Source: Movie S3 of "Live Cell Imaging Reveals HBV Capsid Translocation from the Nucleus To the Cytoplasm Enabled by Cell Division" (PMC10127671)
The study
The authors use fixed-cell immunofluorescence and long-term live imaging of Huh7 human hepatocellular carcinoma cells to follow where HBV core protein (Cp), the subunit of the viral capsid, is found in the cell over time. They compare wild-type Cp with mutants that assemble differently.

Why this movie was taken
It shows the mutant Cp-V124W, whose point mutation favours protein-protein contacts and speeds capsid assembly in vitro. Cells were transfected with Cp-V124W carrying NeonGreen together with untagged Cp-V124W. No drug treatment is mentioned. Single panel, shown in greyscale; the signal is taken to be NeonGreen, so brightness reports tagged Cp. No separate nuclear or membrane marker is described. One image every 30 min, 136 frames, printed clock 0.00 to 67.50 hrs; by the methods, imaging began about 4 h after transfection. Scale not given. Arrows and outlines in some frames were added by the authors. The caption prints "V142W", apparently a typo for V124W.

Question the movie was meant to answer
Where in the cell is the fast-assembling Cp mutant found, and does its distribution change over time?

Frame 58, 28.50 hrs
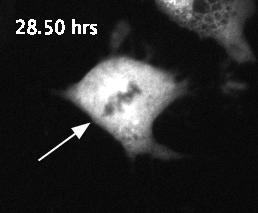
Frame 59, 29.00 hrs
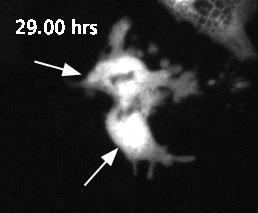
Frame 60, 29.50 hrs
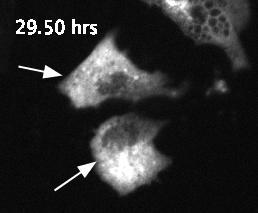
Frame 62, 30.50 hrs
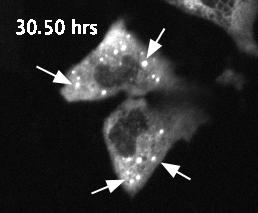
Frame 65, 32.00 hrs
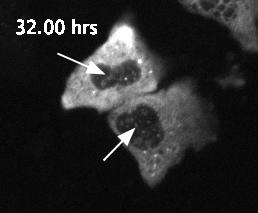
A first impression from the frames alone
Synchronous burst of round cytoplasmic Cp bodies that form and dissolve within about 2.5 h of mitotic exit. Seen: fine foci at 29.5 h become fewer, brighter, round bodies by 30.5 h in both daughters, and only weak specks remain by 32 h, when small nuclear foci appear. The background describes no such phase. Established: mitotic exit removes kinase activity, and nucleolar and PML material forms transient cytoplasmic bodies at this stage. Inference: Cp may ride on these bodies, or condense itself as its tail is dephosphorylated and regains RNA binding. Either would give the cell a window in which Cp is briefly concentrated outside the nucleus. Dissolution argues against irreversible aggregation.

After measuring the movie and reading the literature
Viral protein droplets flash up after cell division
In the one filmed division of a cell making a fast-assembling hepatitis B core protein, about two dozen round dots appeared in the cytoplasm of both daughter cells and faded within about three hours; whether they form on normal nucleolar material, as the timing suggests, was not tested.

One division of one Cp-V124W cell was filmed, with no nucleolar or PML marker, so the cause of what follows is untested.

Before dividing, the cell holds Cp-V124W in large bright intranuclear bodies, which the authors identify as nucleoli by B23 staining of fixed cells. These bodies are gone at 28.0 h, half an hour after they were last seen. As the daughters separate, round bodies appear in the cytoplasm of both: 4 at 29.5 h, 13 at 30.0 h, 17 at 30.5 h, then 13 at 31.5 h, 8 at 32.0 h and none at 32.5-33.0 h. Both sisters peak in the same frame, with 14 and 9 bodies at a looser threshold.

I planted artificial spots to learn what the count can see. Their loss is sound: sensitivity is higher at 32.5-33 h than at 30 h, while nuclear specks and the neighbouring cell stay sharp. Their absence in mitosis is much weaker. At 28.5-29.0 h the rounded, clipped cell hides most spots, and at 28.0 h 16-66% would be found. So the large nucleolar bodies clearly dissolve or break up, but fine remnants may persist; gathering anew from a fully even pool is likely, not shown. Merging into fewer bodies is not shown either.

The other movies differ, one division each. Assembly-incompetent Y132A makes no bodies, and most would have been detected. Wild-type Cp builds foci slowly over hours, and they persist. This hints at a need for assembly, and at a mutant difference, but cannot establish either.

The best reading, at about 45%, is that Cp follows nucleolar material. Nucleolus-derived foci are known cytoplasmic dots that arise after chromosomes separate, carry nucleophosmin and rRNA, and keep nucleophosmin into G1. Against this, Cp does not coat metaphase chromosomes, mean nuclear Cp does not rise as bodies fade, and nucleolar wild-type Cp gives no burst. Self-condensation, remnants and PML-type bodies, which also disassemble in early G1, remain open.

The authors saw this: they arrowed the bodies and wrote that the protein relocalized to the cytoplasm 'and then the structures dissipated'. Fig 6B omits the peak and plots mean intensity only; Figs 4 and 7 do not show it. What is left as new is the time course, the contrast between movies and a testable link to a known mitotic-exit body. Live nucleophosmin with Cp-V124W, in z-stacks every minute or two over many divisions, would decide.

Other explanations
1. Cp self-condensation or assembly at mitotic exit (e.g. tail dephosphorylation), no host body needed: about 22%. For: assembly-incompetent Y132A makes none, with good sensitivity. Against: loss within 2-3 h is odd for capsid clusters; WT foci persist. Can coexist with the NDF account.
2. Surviving pieces or fine remnants of nucleolar Cp carried through mitosis and seen again once the cell flattens: about 12% (raised). For: planted spots are nearly invisible at 28.5-29.0 h; one or two faint spots at 28.0 h. Against: 0 at >25% at 28.0 h, where 66% of 100-level spots would be found; the huge 27.5 h bodies are clearly gone.
3. Other mitotic-exit bodies (CyPN/PML, interchromatin granules): about 12%. For: CyPNs lie in G1 cytoplasm, recruit import factors and disassemble after mitosis. Against: PML assemblies persist through mitosis, but my metaphase test is too weak to use this strongly; interphase Cp bodies match nucleoli.
4. Focus, flattening or display effect: about 5%. For: the cell flattens; single plane; clipped display. Against: disappearance occurs while sensitivity rises, nuclear specks and neighbour stay sharp.
5. Autophagic/endosomal or proteasomal clearance: about 4%. Untested.

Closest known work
PMC10127671 (opened): nearest; same movie, and already states cytoplasmic relocalisation then dissipation. New here: counts, timing, the contrast with the S1/S2 cells, and the NDF proposal (untested).
PMC3347620 (opened): NDF in mouse fibroblasts, same cell-cycle window, B23 kept into G1; no viral protein.
PMC6721746 (opened): CyPN/PML bodies in G1 cytoplasm that disassemble; PML persists through mitosis.
PMC8545122 (opened, passages): HBV Cp nucleolus-nucleus-cytoplasm flux in fixed cells; nucleolar Cp is dimer and V124W mostly cytoplasmic there; a search for mitosis/telophase/NDF words gave only citations.
PMC4786410 (abstract only): NPM1 phase-separates with R-motif proteins and rRNA.
PMC10878513, PMC3245299 (abstracts only): Cp tail phosphorylation; mitotic exit not mentioned.

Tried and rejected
My earlier claim that metaphase is free of foci was cut back: the planted-spot test showed 3-30% recovery at 28.5-29.0 h. First detectors had a false floor of about 30-50 spots from edges, arrows and clock text; replaced by the ring-percentile test. Coarsening: not supported. Body tracking: mostly failed (an earlier version crashed), so no per-body lifetimes are claimed. Chromosome coat: not found. WT repeat: not found. Ten searches of titles/abstracts found no HBV Cp in NDF; the classic NDF papers were not retrieved.

